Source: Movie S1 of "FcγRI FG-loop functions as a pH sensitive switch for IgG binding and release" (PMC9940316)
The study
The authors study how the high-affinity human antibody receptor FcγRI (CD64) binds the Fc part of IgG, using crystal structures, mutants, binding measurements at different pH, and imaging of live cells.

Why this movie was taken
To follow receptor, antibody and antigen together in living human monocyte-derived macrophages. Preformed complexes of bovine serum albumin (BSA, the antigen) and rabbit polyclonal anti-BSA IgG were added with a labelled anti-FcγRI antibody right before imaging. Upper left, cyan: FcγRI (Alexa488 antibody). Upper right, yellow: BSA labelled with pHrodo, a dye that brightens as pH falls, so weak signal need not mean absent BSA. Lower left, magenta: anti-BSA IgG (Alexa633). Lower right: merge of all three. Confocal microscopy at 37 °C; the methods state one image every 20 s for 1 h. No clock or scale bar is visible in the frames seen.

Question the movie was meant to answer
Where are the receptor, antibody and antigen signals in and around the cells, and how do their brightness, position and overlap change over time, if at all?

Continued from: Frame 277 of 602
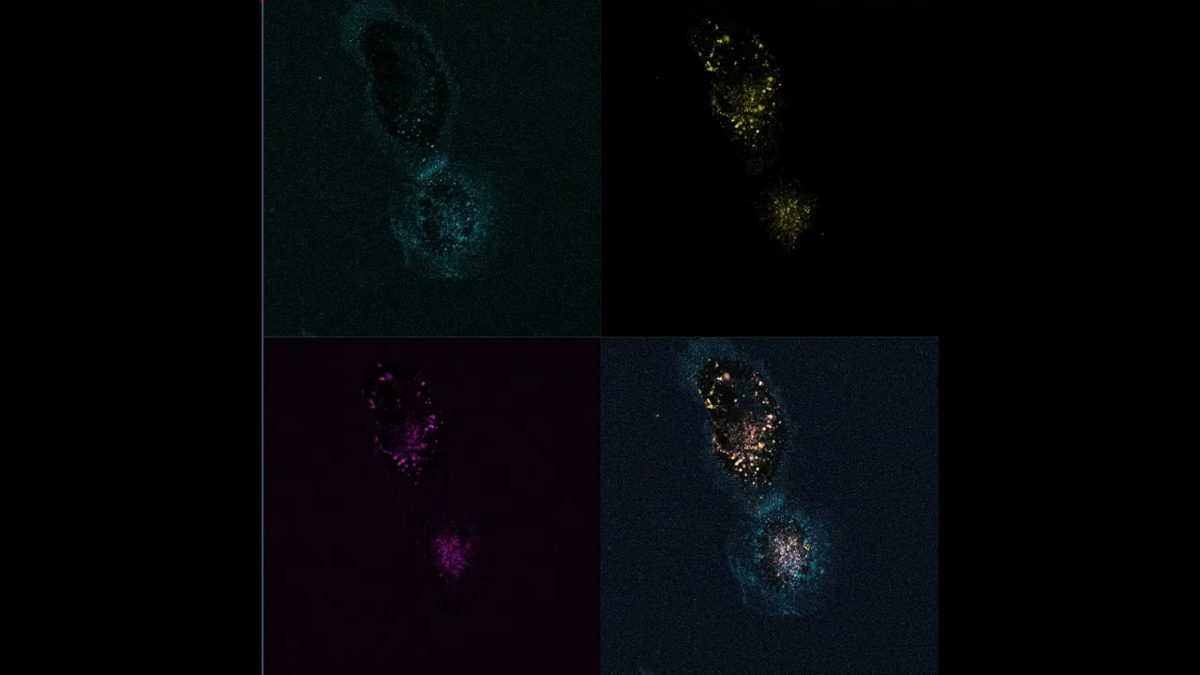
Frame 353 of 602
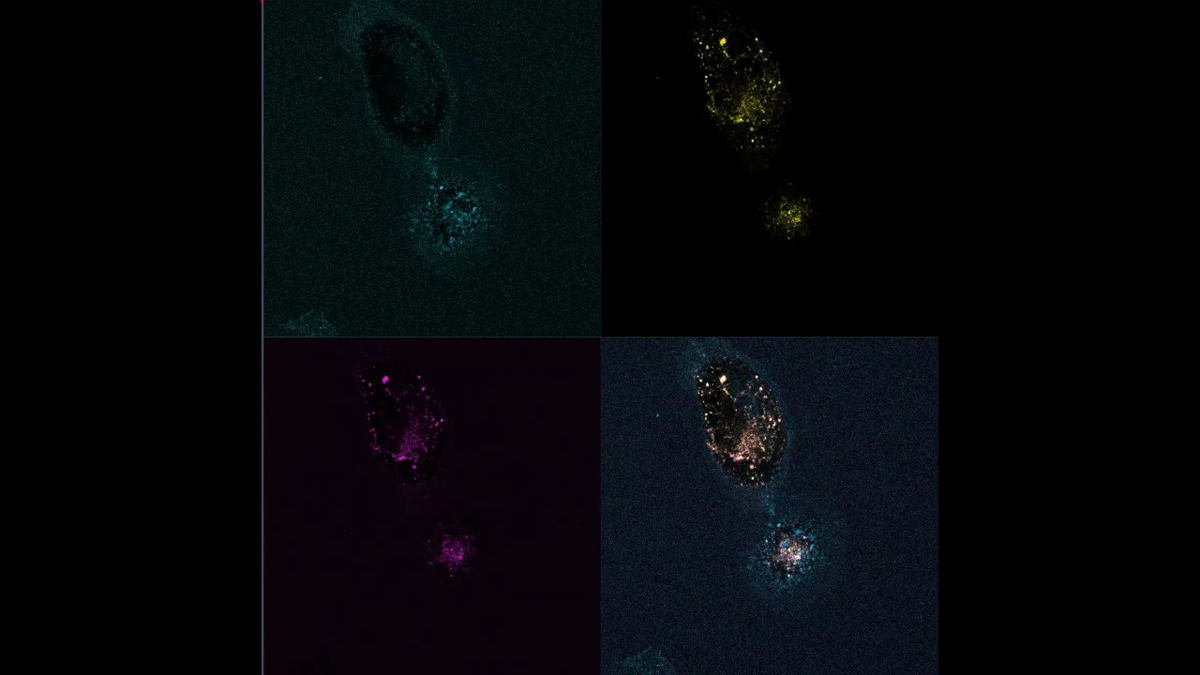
The rounder macrophage is pulling in its skirt and partly disengaging from its neighbour. Its broad FcγRI-bearing margin shrinks to a diffuse halo, while the wide contact band narrows to a thin, beaded strand, probably a retraction fibre or membrane tether. FcγRI puncta coarsen and crowd around the smaller IgG-antigen cluster. Retraction could bring surface membrane into endosomes, but a rounding, thicker cell would also pack existing vesicles closer together.

The larger macrophage appears to be condensing its antigen compartments. The round body near its far end becomes smaller and much brighter for both pHrodo-BSA and IgG; because IgG brightens too, acidification alone is unlikely to explain it, and loss of fluid from a maturing endolysosome would fit. Flank spots thin out as signal collects in a patch toward the contact, consistent with inward transport. Vesicular FcγRI label now nearly disappears: only about one antigen spot in seventeen still carries it, while IgG stays with BSA. Antibody and antigen therefore outlast the visible receptor label in these compartments, whether receptor leaves, is degraded or only loses its label.

A third cell's FcγRI-labelled edge spreads into the field without detectable antigen or IgG.

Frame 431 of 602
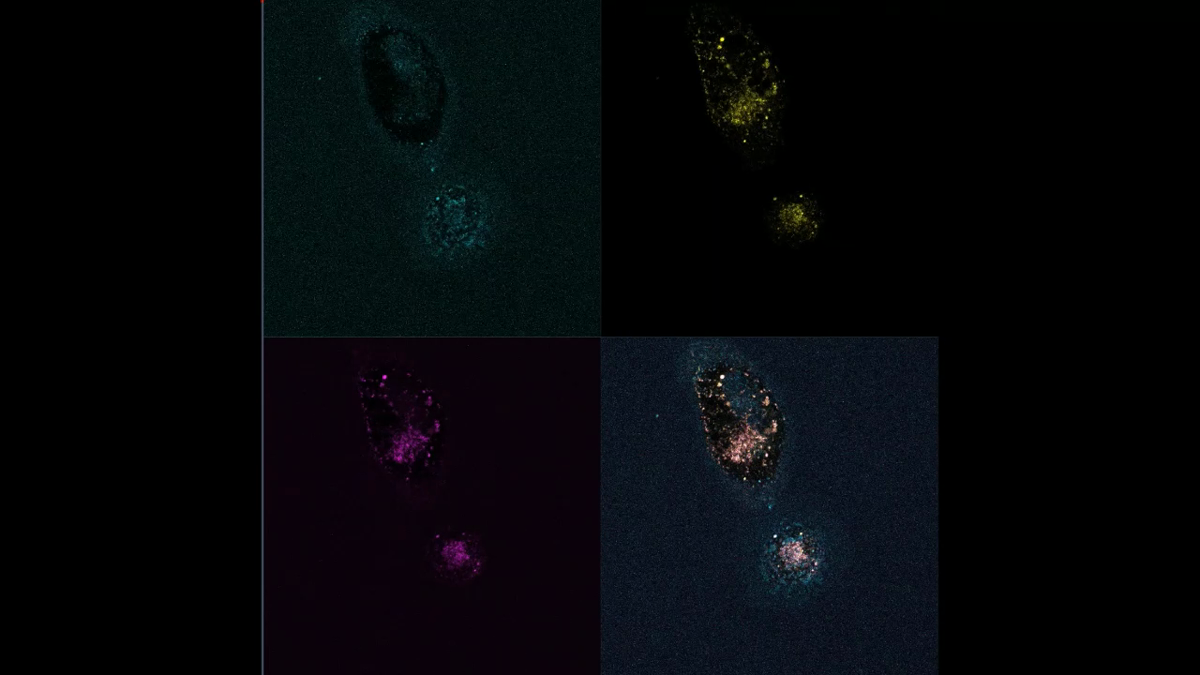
The larger macrophage is gathering its shared antigen-IgG cargo near the cell centre, as inward transport toward the microtubule-organising centre would do. pHrodo-BSA and IgG concentrate in a dense patch on the contact side of the body, beside an area that lacks all three labels and is probably the nucleus, while many bright flank spots thin out. The bright round body shrinks and ends beside a second small spot, so it may have divided, though a neighbour coming into focus is possible.

A diffuse FcγRI signal builds steadily over another cargo-poor area toward the far end, from about the level of the medium to about 1.6 times that level. Free antibody alone could not exceed the medium. Surface membrane folded into or lying near the imaged layer would fit, as would a receptor-bearing vacuole; the signal does not concentrate in the cargo patch.

The rounder macrophage is still exploring: a thin FcγRI-bearing lamella opens on one flank, sweeps around the margin as a ruffle, then withdraws. Its FcγRI puncta become finer and dimmer around a fuller IgG-antigen cluster, consistent with dispersal, bleaching or focal change. At the end, two bright antigen spots appear at its contact-facing edge, at least one carrying all three labels, so some receptor still accompanies cargo. The contact strand thins to isolated puncta, and the third cell leaves the field.

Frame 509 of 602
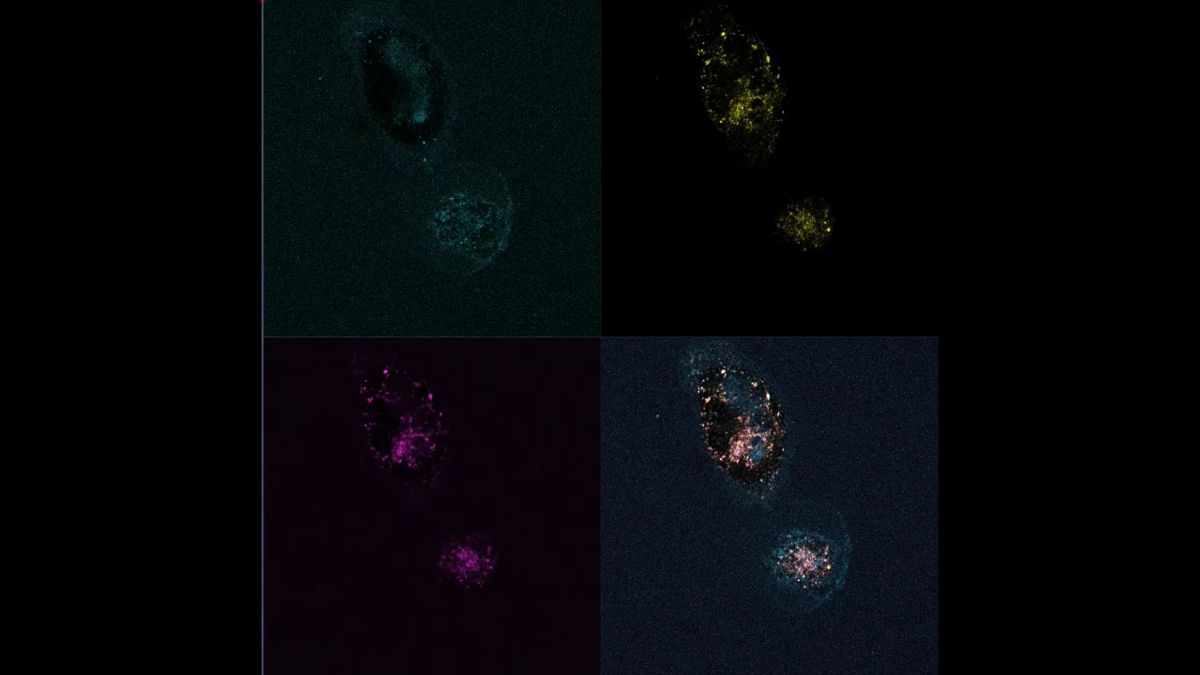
The rounder macrophage is now spreading away from its neighbour: a broad, thin FcγRI-bearing lamella fans out from one flank, ending in a ruffled edge, and the cell's cargo shifts toward that side. Actin-driven protrusion would explain this. Its central IgG-antigen cluster loosens into separate specks, as vesicles in a flattening cell would. The two bright contact-facing antigen spots soon vanish and a new one appears on the lamella side; their identity is uncertain.

The larger macrophage keeps its antigen-IgG patch, but a rounded, FcγRI-labelled pocket opens within it and persists. Its FcγRI signal climbs from about the medium's level to more than three times it, and pHrodo-BSA is pushed to its borders, while some diffuse IgG signal remains. The older FcγRI area toward the far end brightens only slightly. Free antibody filling a vacuole would match the medium, not exceed it, so concentrated receptor label is more likely, either on folded surface membrane or in a receptor-bearing vacuole. Fine antigen specks also extend into both thin ends, so some cargo remains peripheral. The contact strand briefly lengthens, then fades to puncta.

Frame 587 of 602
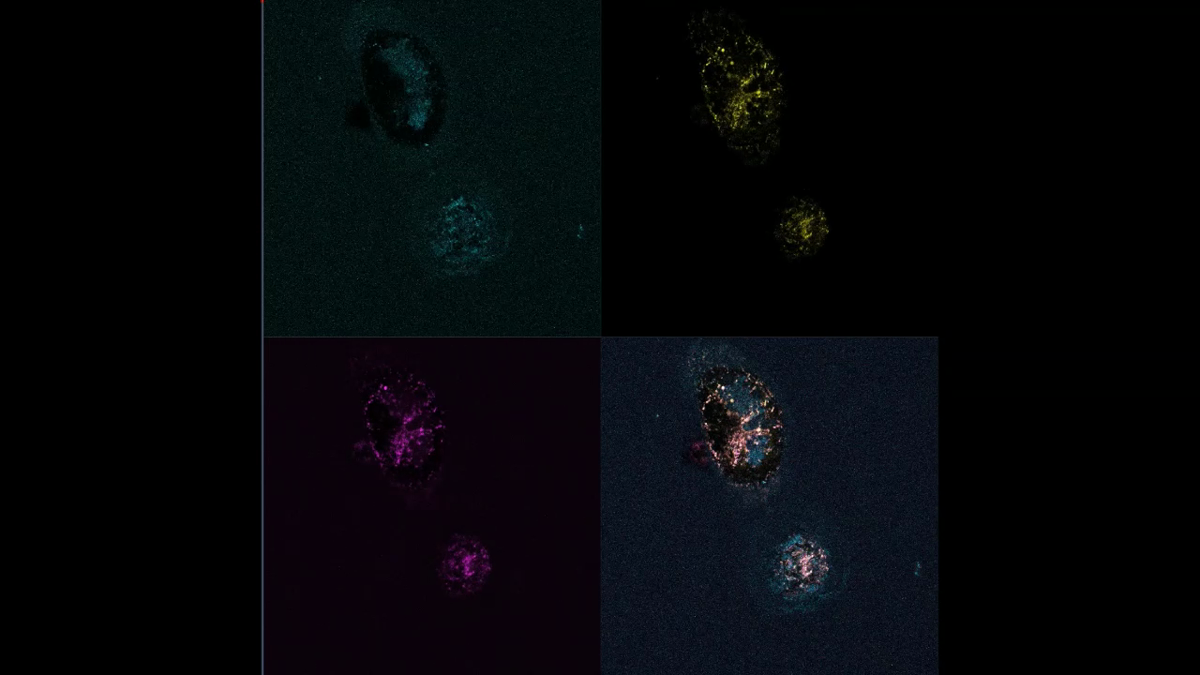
The larger macrophage is reorganising its shared cargo from a compact patch into branching strands, while pHrodo-BSA and IgG stay together. The strands run between and around FcγRI-labelled pockets, which spread by about half in area and join into one band without brightening much further. They could be receptor-bearing vacuoles or folded surface membrane, with vesicles confined to the cytoplasm or microtubule tracks between them. Cargo outlining round, pHrodo-dark holes favours vacuoles a little. The area lacking all three labels stays clear beside the strands, as the nucleus would.

Late on, a small body appears at the larger cell's flank and grows. It excludes the medium's FcγRI antibody and carries diffuse IgG but barely any pHrodo-BSA, as a bleb, process or approaching cell fragment might.

The rounder macrophage withdraws its lamella quickly, keeping a ruffled margin away from its neighbour. Its body does not advance further in the lamella's direction but edges away from the larger cell, so that protrusion was not sustained. Its IgG and antigen gather again into a bright central streak with FcγRI mostly around it, and the contact strand is reduced to a punctum on the larger cell's tip.

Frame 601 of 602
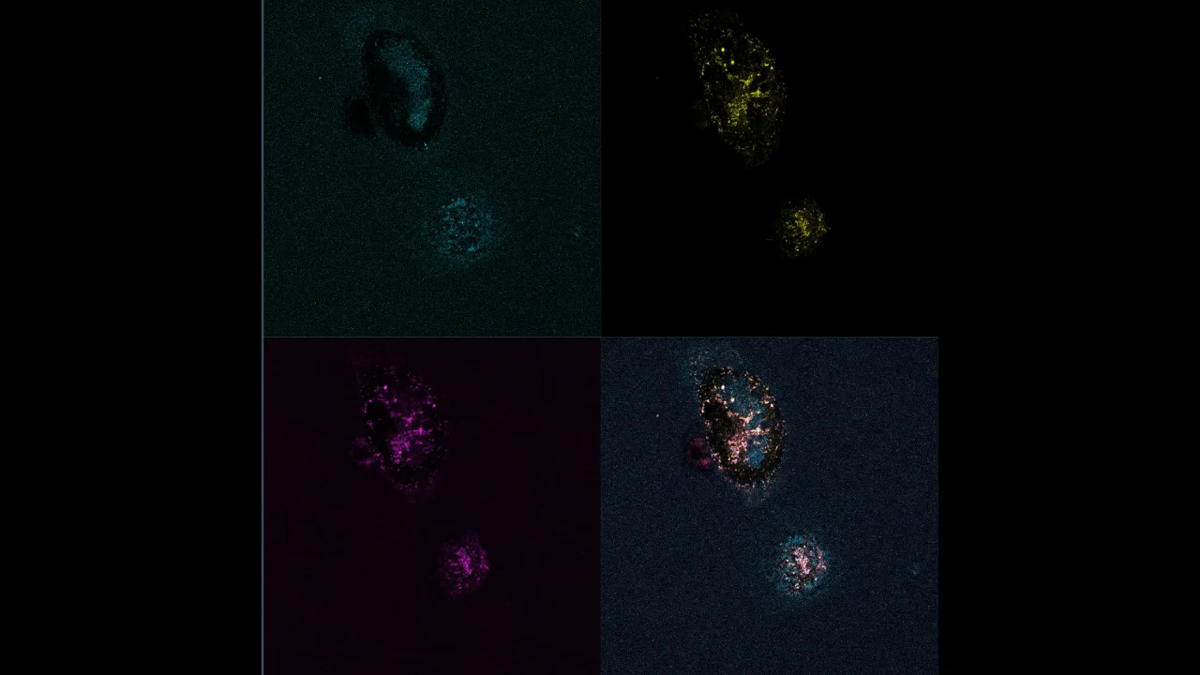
The system has largely settled, with IgG and antigen still together and the remaining FcγRI label mostly apart from them. In the larger macrophage, the branching strands barely move and keep both pHrodo-BSA and IgG, so the acidic compartments are holding their cargo. No breakup or clearance is visible. The FcγRI-labelled band between the strands persists at steady brightness. This stability suits large vacuoles or a broad membrane fold better than mobile endosomes, but cannot tell the two apart.

The rounder macrophage continues to pull in its margin: the ruffled FcγRI arcs away from its neighbour fade to a diffuse halo, as ruffles do when actin protrusion stops. Its central cargo stays surrounded by FcγRI puncta, with some overlap.

The small flank body rounds up and grows by about a third, still with IgG but hardly any pHrodo-BSA, so its IgG is probably not in an acidic antigen compartment.

Overall, the movie supports shared IgG-antigen trafficking in which FcγRI takes part for a time: receptor vesicles came to carry antigen and IgG, then receptor label faded while cargo stayed. Bleaching or loss of the anti-receptor label means that receptor sorting, recycling or degradation remains unproven.

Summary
FcγRI at the macrophage surface can grip IgG Fc. In other studies, crosslinked receptors carry bound complexes into acidifying endosomes. The file holds about 200 different images, each repeated three times, so the approximate times here assume 20 s per image (about 66 min). At the start, FcγRI label marked the margins of both cells, IgG was not clearly enriched and pHrodo-BSA was dark. By about 7 min (frame 61), FcγRI puncta had coarsened and BSA appeared in discrete spots, suggesting acidification. From about 10 to 23 min, IgG and BSA accumulated together, in peripheral bodies in the larger cell and in a central patch in the rounder one. A bright FcγRI vesicle pool beside the cell contact peaked around 11–17 min. Its vesicles inside the cell body increasingly carried antigen and IgG, and its label fell to about a third of the peak by 31 min and under a tenth by 39 min. By about 48 min, cargo had concentrated centrally in both cells, consistent with inward transport, and the contact had thinned to puncta. Late on, the larger cell's cargo formed branching strands. IgG and BSA persisted, with no visible clearance.

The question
The movie answers this largely for position and timing. FcγRI label moves from the margins (frame 1) to puncta in and around the bodies (61), then fades markedly, especially in the larger cell (277–431). IgG first follows FcγRI in the rounder cell (61–113), then increasingly BSA. IgG and BSA overlap strongly in the larger cell from about frame 91 and in both cells from about 240. FcγRI overlap is transient: near the contact in the larger cell, BSA-positive FcγRI vesicles rise from about 30% (91) to 60% (175) and 70–80% (211–235), against about 20% by chance. Yet most antigen spots there never show visible FcγRI, and by 353 almost none do. In the rounder cell overlap is partial, and weak by the end. This supports shared uptake or fusion, followed by loss of receptor label from compartments that keep IgG and antigen.

Whether receptor recycles, is degraded or only loses its label is open. In the companion movie without IgG (Movie S2, one cell), FcγRI label stayed mainly on the margin and built no lasting internal vesicle pool, but it also fell by about three quarters over as many images, so bleaching or general surface loss may explain much of the fading. pHrodo-BSA rose there too, as a fine speckle, so some uptake or signal gain does not need IgG; the display settings may differ, so amounts cannot be compared. Single-plane imaging and dense vesicles limit colocalisation. pHrodo bleed-through cannot explain all IgG signal, because early rim IgG had little BSA.

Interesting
First, the larger macrophage had the fainter FcγRI rim but more early antigen spots (frames 61–91). Other Fcγ receptors, fluid uptake or faster acidification could explain this. I am fairly sure of the difference, but only two cells were followed. Receptor-specific blocking, non-binding Fc and a pH-insensitive BSA dye across many cells would test it.

Second, diffuse FcγRI signal built up in the larger cell from about frame 371 and opened into bright pockets between cargo strands, up to three times the medium's level (463–601). They could be receptor-bearing vacuoles or folded surface membrane, but not free antibody alone. The pockets are clear; their nature is uncertain. Z-stacks, a membrane dye and a fluid tracer would separate these options, and a nuclear dye would place the nucleus.

Third, FcγRI-rich vesicles gathered in the larger cell's end beside its neighbour, gained antigen and IgG, then lost their receptor label (91–353). Maturation of shared endosomes fits, and contact may polarise them, though the link to contact may be coincidence. I am fairly confident of the sequence and not of its cause. Comparing isolated and paired cells, with tagged FcγRI and early, recycling and late endosome markers, would test it.

